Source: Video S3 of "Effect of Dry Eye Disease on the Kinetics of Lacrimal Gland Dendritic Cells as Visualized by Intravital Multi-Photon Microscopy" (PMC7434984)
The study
The authors set up intravital multiphoton imaging of the surgically exposed, temperature-controlled lacrimal gland in anaesthetised female mice, and use it to examine the shape and movement of conventional dendritic cells (cDCs) in a dry eye model made by housing mice in low humidity with high airflow (desiccating stress).

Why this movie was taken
It is the 4-week desiccating stress condition; companion movies show a naïve gland and a 2-week gland. The mouse is CD11c-YFP × Thy1-YFP. Yellow is YFP, which the caption assigns to cDCs (the Thy1 transgene can also label neurons). Blue is second harmonic signal from collagen. Pale or white spots are not explained. A title card comes first, then a single view. Stacks of 3 µm optical sections were taken every 30-60 s; the clock (h:min:s) reads 0:58:37 at the end. A colour bar marked "Time" is printed beside it. Scale bar 50 µm.

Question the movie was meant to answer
What do the YFP-positive cells look like in this gland, how are they distributed, and how, if at all, do they move or change shape over the recording?

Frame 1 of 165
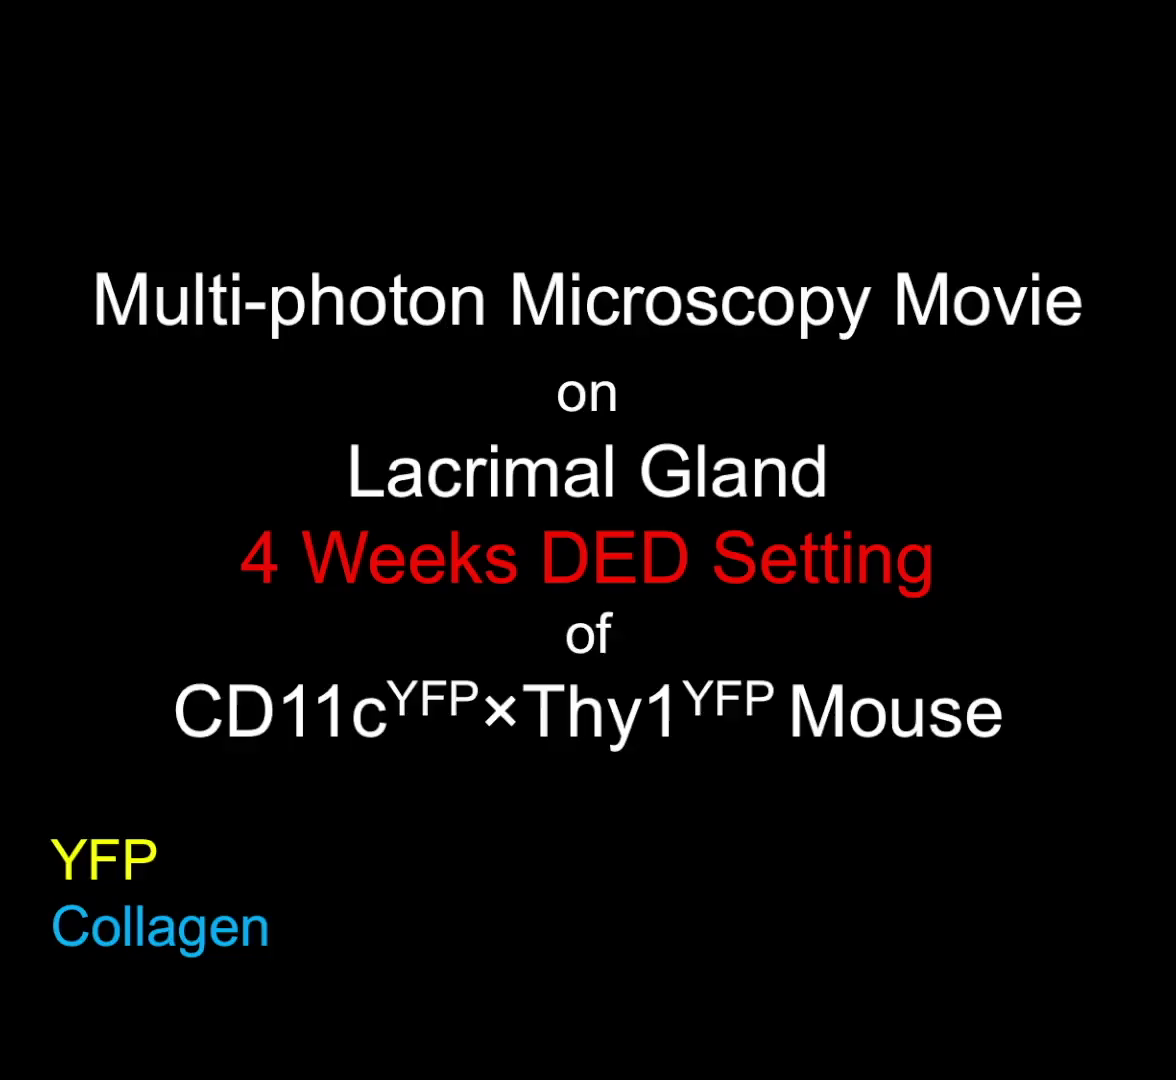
The lacrimal gland makes the watery part of the tear film: acinar cells secrete fluid and protein into ducts, driven largely by parasympathetic nerves, while a collagen-bearing stroma carries vessels, nerves and resident immune cells. Among these, conventional dendritic cells sample antigen. How much such cells move depends on the tissue: in resting mouse skin, epidermal Langerhans cells sit still and dermal dendritic cells crawl at about 3.7 µm/min, yet more than half of the dermal cells stop within hours of a bacterial danger signal (PMC2583051). Other activated dendritic cells leave through lymphatics to prime T cells in draining nodes, so neither settling nor crawling proves activation by itself.

Desiccating stress dries the ocular surface, and in dry eye models generally the resulting inflammation can involve the gland. This experiment asks whether, after four weeks of it, the gland's dendritic cells differ in form, distribution or motility. CD11c-driven YFP should mark them, although some macrophages can also express CD11c, and Thy1-driven YFP can mark nerve fibres, so cell shape will have to help separate these. Second harmonic signal shows fibrillar collagen, a fixed scaffold against which true migration can be told from tissue drift.

The gland itself is not yet in view; this frame only names the four-week condition, the mouse and the two signals. Whether these cells are rounded or branched, settled or crawling therefore remains open.

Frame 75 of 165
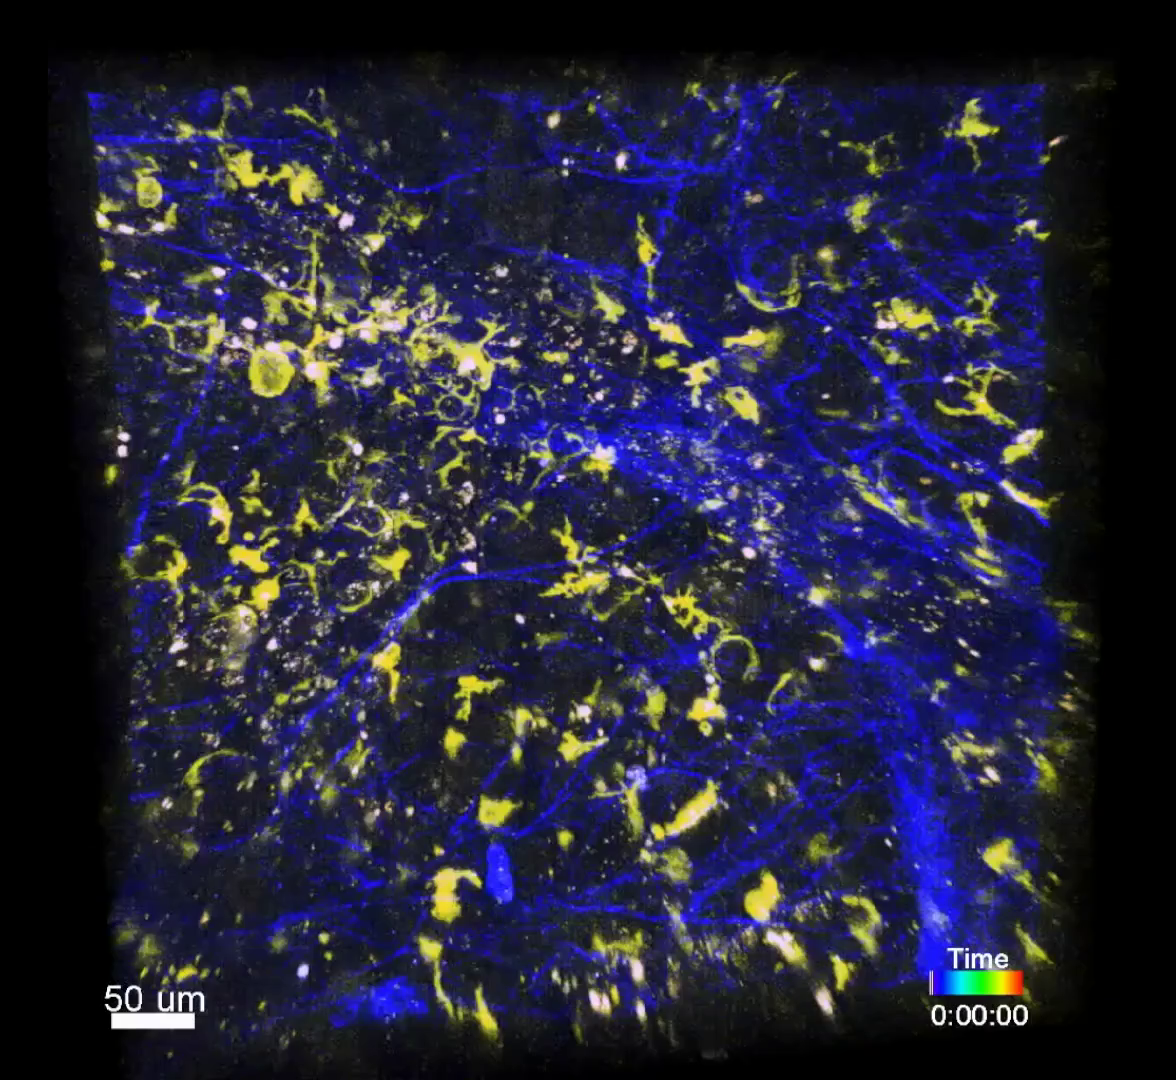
After four weeks of desiccating stress, the gland holds a dense, mixed population of YFP-positive cells, most probably cDCs with perhaps some CD11c-expressing macrophages. Many send out several branched processes, the usual form of a tissue-sampling cell, while others are compact or elongated. They are most crowded in one stretch of the gland, where neighbouring processes nearly touch, and sparser elsewhere.

Several cells curve around dark, rounded spaces roughly 25-40 µm across, a size that fits acini. They are probably moulded to the epithelium's outer surface, where they could sample secretory cells. A few large, rounded YFP bodies remain unidentified. Long, continuous fibres that would suggest Thy1-labelled nerve are not obvious.

Collagen forms thick bands and a finer mesh between the cells, consistent with septa and stroma. Streaked shapes at the volume's edges may reflect the tilted 3D view. The clock reads zero, so motility is still untested, and one gland alone cannot show that stress caused this density.

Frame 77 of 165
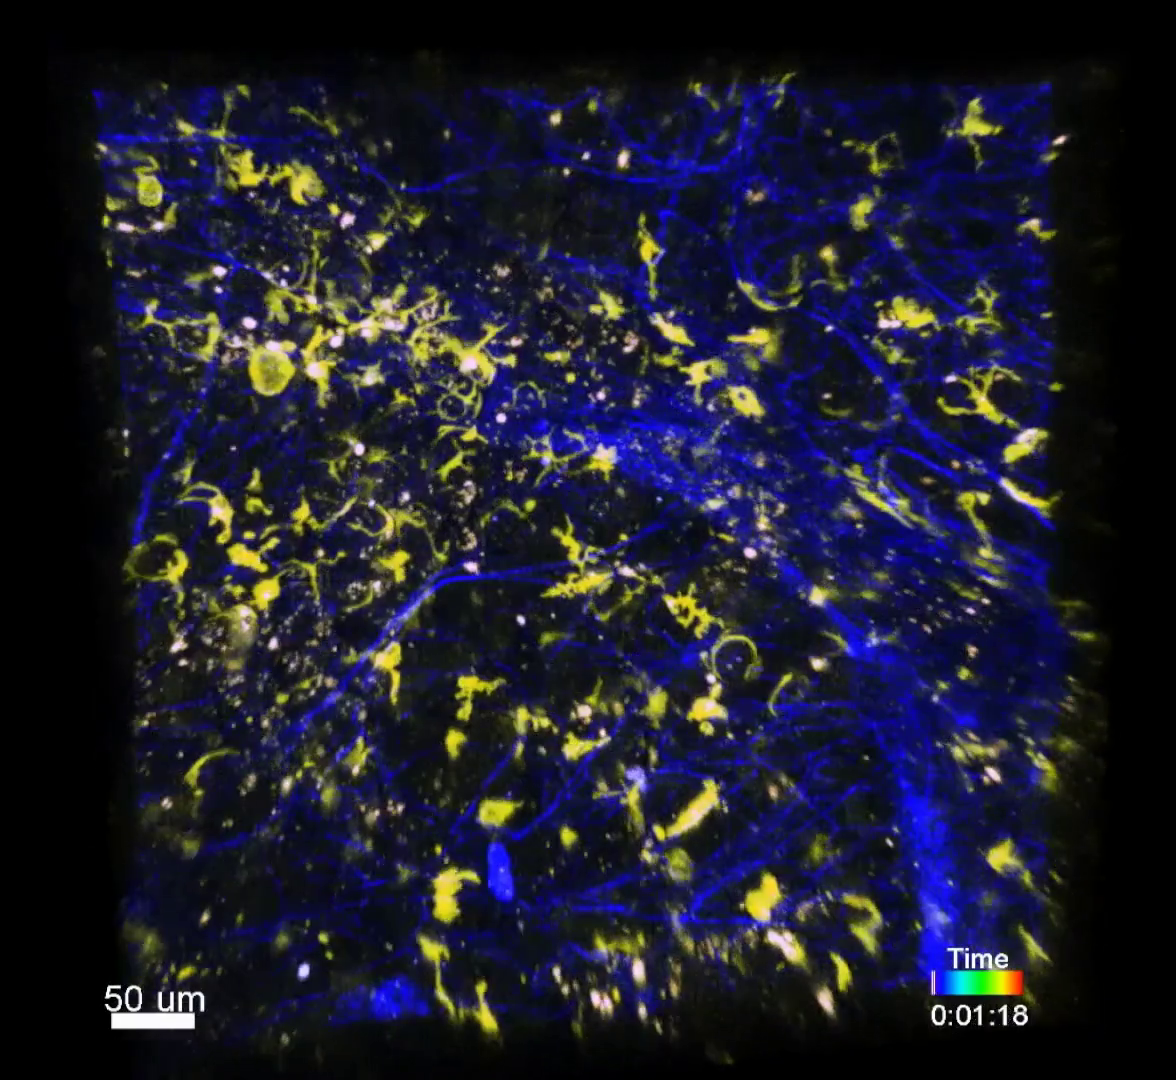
Over the first 78 seconds, the YFP-positive cells stay put. The branched cells keep the same arms, the curved cells still hug their rounded, acinus-sized spaces, and the compact cells hold their places beside the same collagen bands. Dendritic cells crawling through other tissues often cover several micrometres per minute, so a fast migrant should already have moved by about half a cell body, and none clearly has. Slower crawling, or fine probing by the process tips, could still be missed over so short an interval.

Collagen signal falls somewhat across the whole gland and some strands fade. Fibrillar collagen is unlikely to be remodelled this quickly, and the opening time point is noisier and brighter overall, so a change in the recording, perhaps with a slight change in the depth sampled, is more likely. The edge of the imaged volume also shifts while cells and fibres remain aligned, which suggests the tissue drift was corrected. So far, these cells look resident rather than on their way out of the gland.

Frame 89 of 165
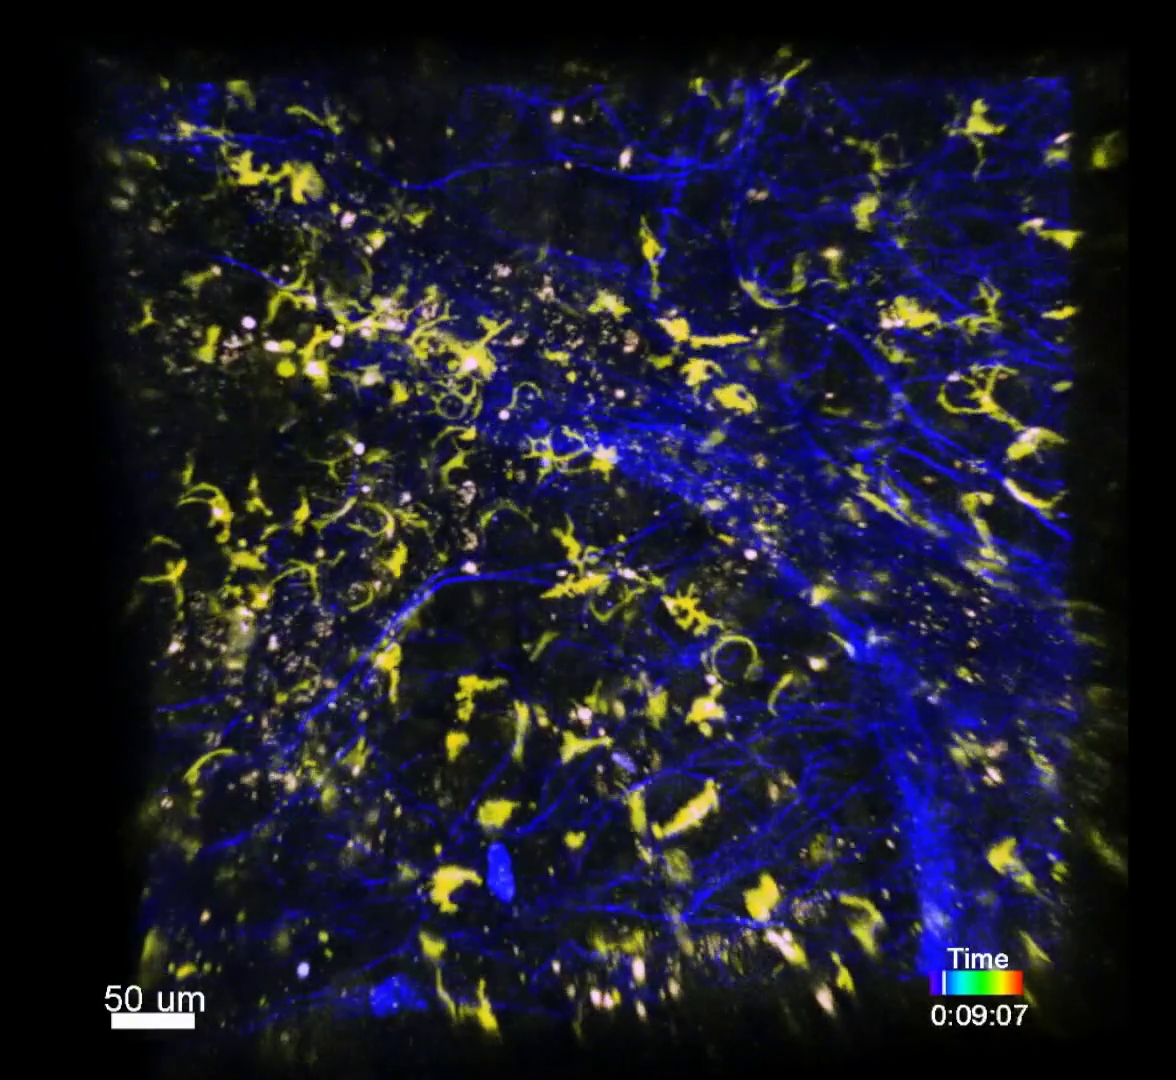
Most YFP-positive cells remain anchored through nine minutes. The branched cells, the arc-shaped cells around acinus-sized spaces and the long cell beside the fine collagen mesh keep their positions to within a few micrometres, so their net crawling is well below 1 µm/min. That strengthens the resident, tissue-sampling reading for the majority.

A small group near the central collagen band is livelier and contains the first clear crawler. One compact cell stretches a thin process toward an upper neighbour until the whole cell is about 40 µm long at 6.5-8 minutes; its rear then follows, and by nine minutes its front abuts that neighbour. Its centre has moved about 27 µm, close to 3.5 µm/min and similar to dermal dendritic cells in mouse skin (PMC2583051). A curved cell next to its path and the nearby fibres hold still, so tissue drift cannot explain the move, although a changed depth may add to the dimming of its tail. Another neighbour flattens and shifts by roughly 6 µm.

The large rounded YFP body beside the crowded cells disappears between about four and six and a half minutes, exposing a smaller round profile. Death or emigration is unlikely, because nearby collagen strands and a ring-shaped cell fade too. That side of the gland probably slid partly out of the sampled depth, so the earlier drift correction seems only partial.

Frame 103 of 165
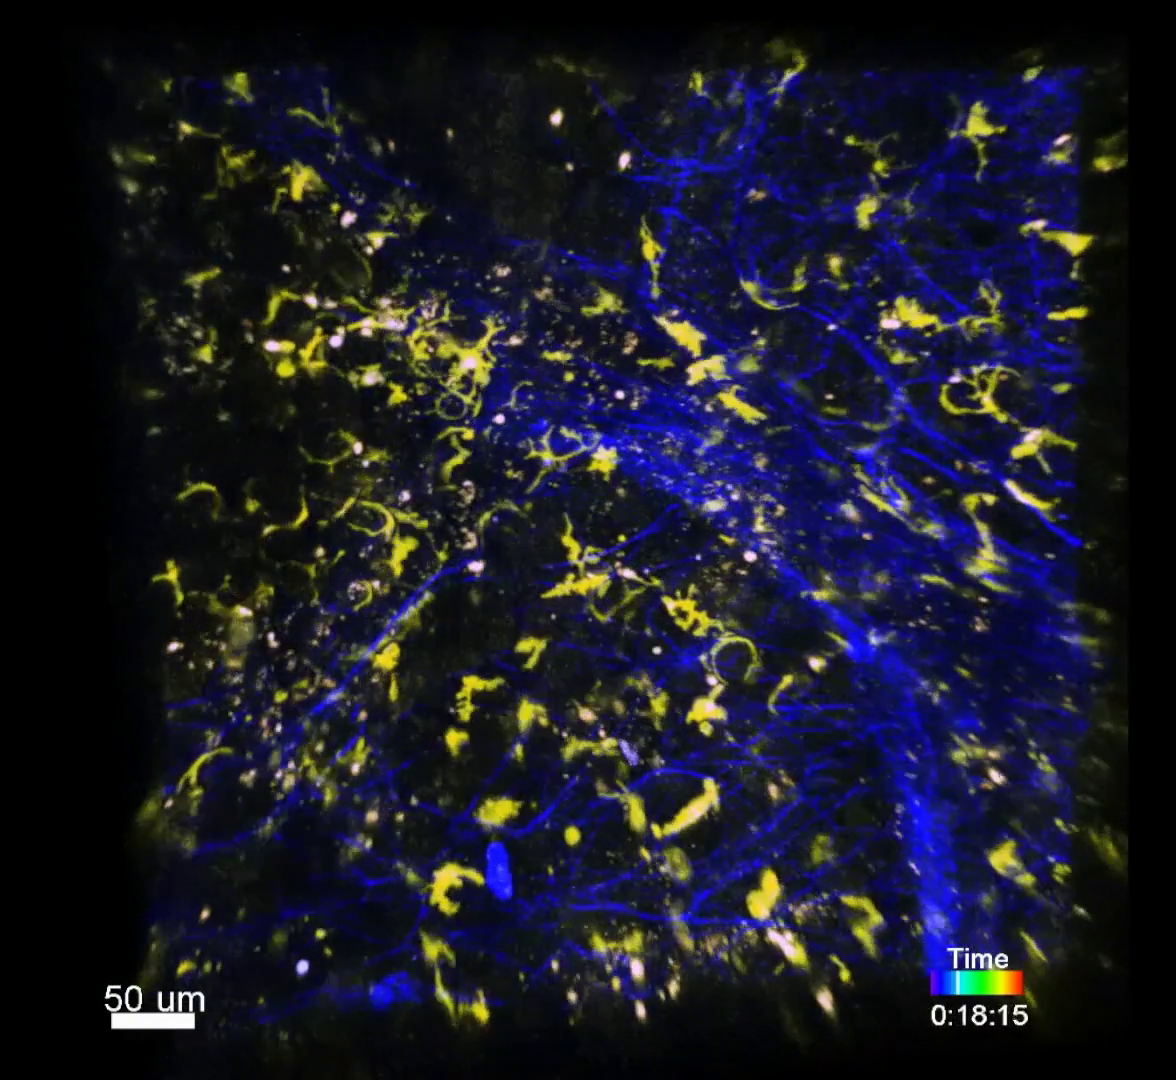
Most YFP-positive cells are still resident at 18 minutes. The ring-shaped cell below the central branched cells and most arc-shaped cells keep their places. Near the far collagen strands, a branched cell holds its body still while it curls one arm from an open hook into a nearly closed loop by about 14-18 minutes, which looks like sampling with a process rather than travel.

Beside the central collagen band, the crawling cell completes its move. It draws in its rear and by about 12 minutes forms one stout profile with the neighbour it reached. That joint profile holds at about 200 µm², only slightly below the two cells' areas added together, so the crawler has probably packed against its neighbour rather than vanished. The pair and the lower cell now lie roughly along the band, perhaps guided by collagen. In the lower gland, a faint, slender profile gains a bright, compact body from about 14 minutes. Collagen there does not brighten with it, so the cell probably climbed into the sampled depth or spread within it.

Across the crowded side, several cells dim or vanish, including part of an upper cluster, but collagen strands there fade with them. This supports continued slipping out of the sampled depth, so these losses cannot be counted as emigration.

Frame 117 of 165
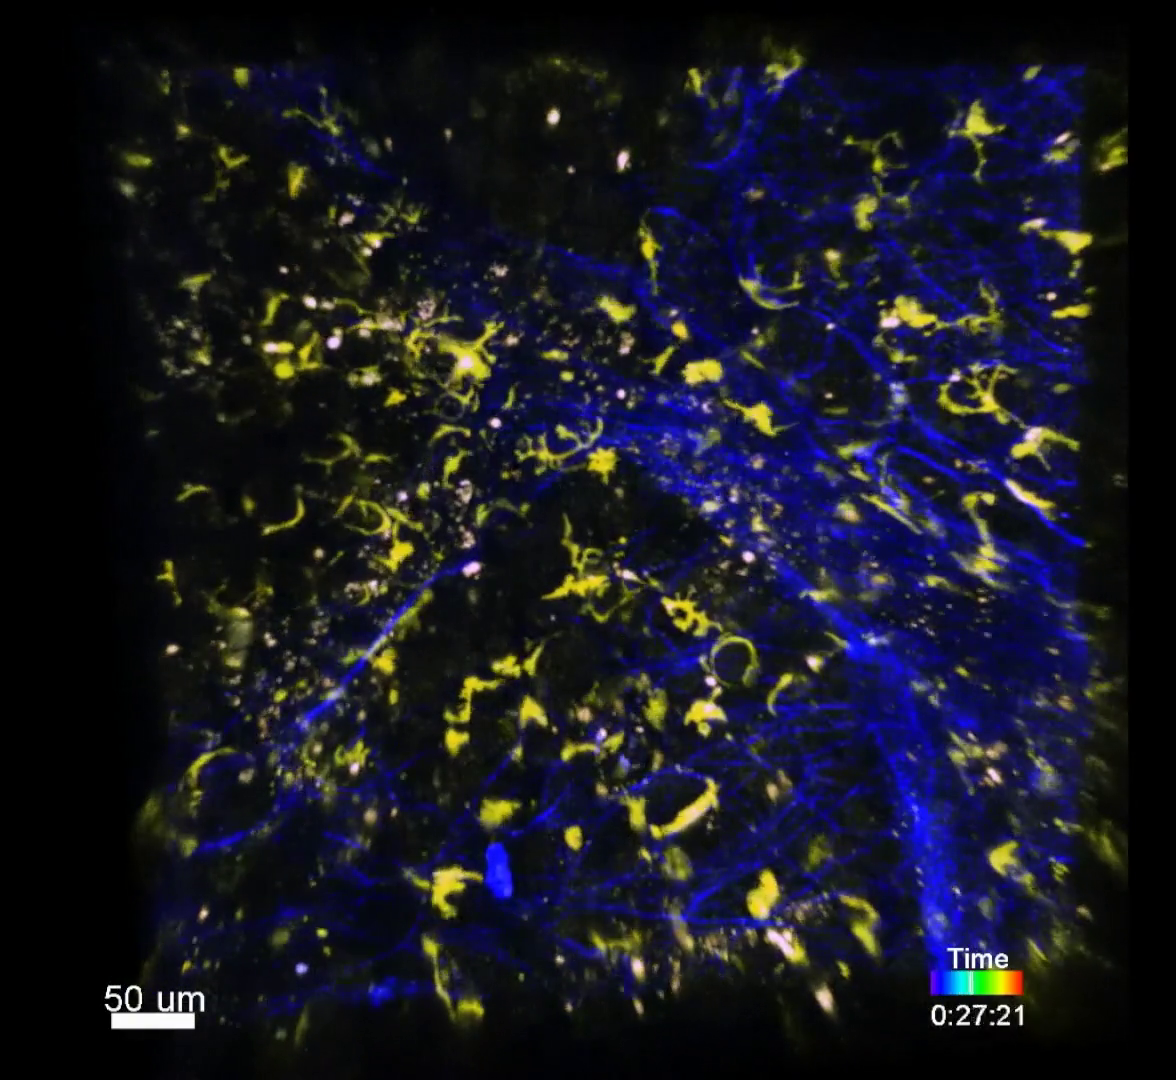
Over these nine minutes, the YFP-positive cells beside the central collagen band meet, part and appear to exchange partners. The upper pair reaches the middle cell by about 19.5 minutes and looks continuous with it until about 21. When they separate at about 22 minutes, the upper body has shrunk from about 200 to 50-80 µm², while the middle profile has grown from about 145 to 220-230 µm². The earlier crawler has probably moved on and packed against the middle cell, leaving its first neighbour behind, although overlap in depth could contribute. Their total area also drops by about a fifth and some collagen nearby fades, so part of the loss may be depth slippage. A separate slender cell beside them sends out a process. The lower cell changes outline and crawls about 13 µm along the band, roughly 1.4 µm/min.

In the lower gland, one compact cell moves 15-20 µm toward a neighbour, about 2 µm/min, and ends almost touching it. A thin profile stays at its starting point, either a stretched tail or a second, slim cell. Collagen around it fades, but the neighbouring cells keep their positions, so depth slippage does not account for its sideways path.

The ring-shaped, looped and most branched cells stay put, so motility is confined to a minority.

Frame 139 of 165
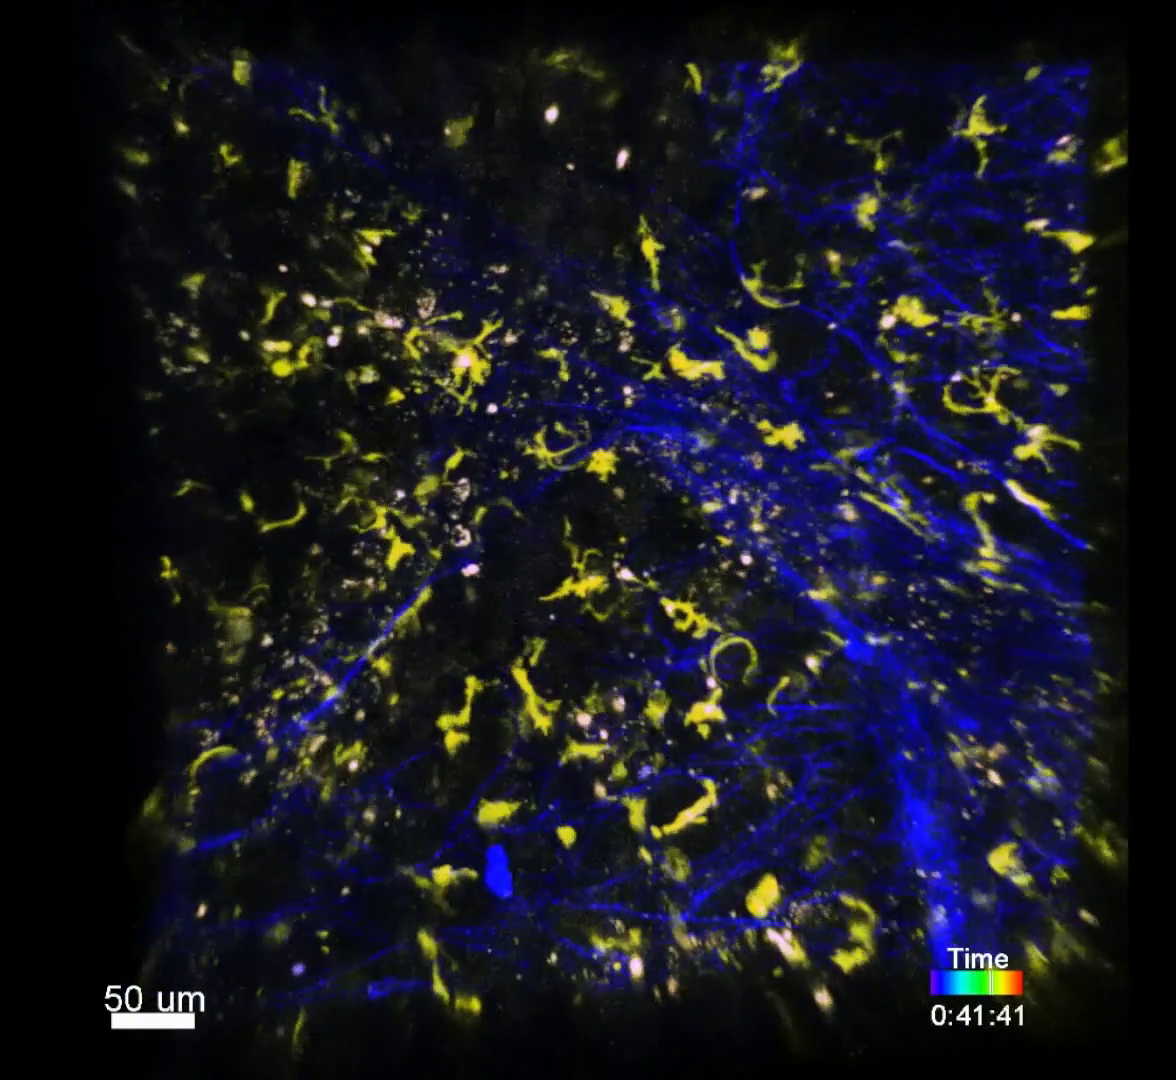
The mobile minority becomes more obvious. Beside the central collagen band, a faint YFP profile comes into view from about 30-32 minutes, close to where the earlier crawler set out. It brightens, draws 10-15 µm toward the middle cell and by 42 minutes has a compact body with a curved process. It probably climbed into the sampled depth, since collagen around it does not brighten alongside it, though tissue tilt cannot be excluded. The lower cell of this group keeps crawling along the band, about 18 µm at roughly 1.3 µm/min, mostly before 36 minutes, then branches again.

In the lower gland, the compact cell draws away from one neighbour and meets another by about 31-33 minutes; together they form one long profile that persists. Its area is close to the sum of the two cells, so sustained contact or overlap in depth is likelier than fusion. On the crowded side, a stout cell spreads until it touches an arc-shaped one.

The ring-shaped cell stays anchored, covering a little over half of its circle as before. A C-shaped cell low in the gland loses one arm by about 35 minutes. Retraction could explain this, but a dim remnant of the arm and fading collagen elsewhere keep depth slippage in play. Most other cells remain resident.

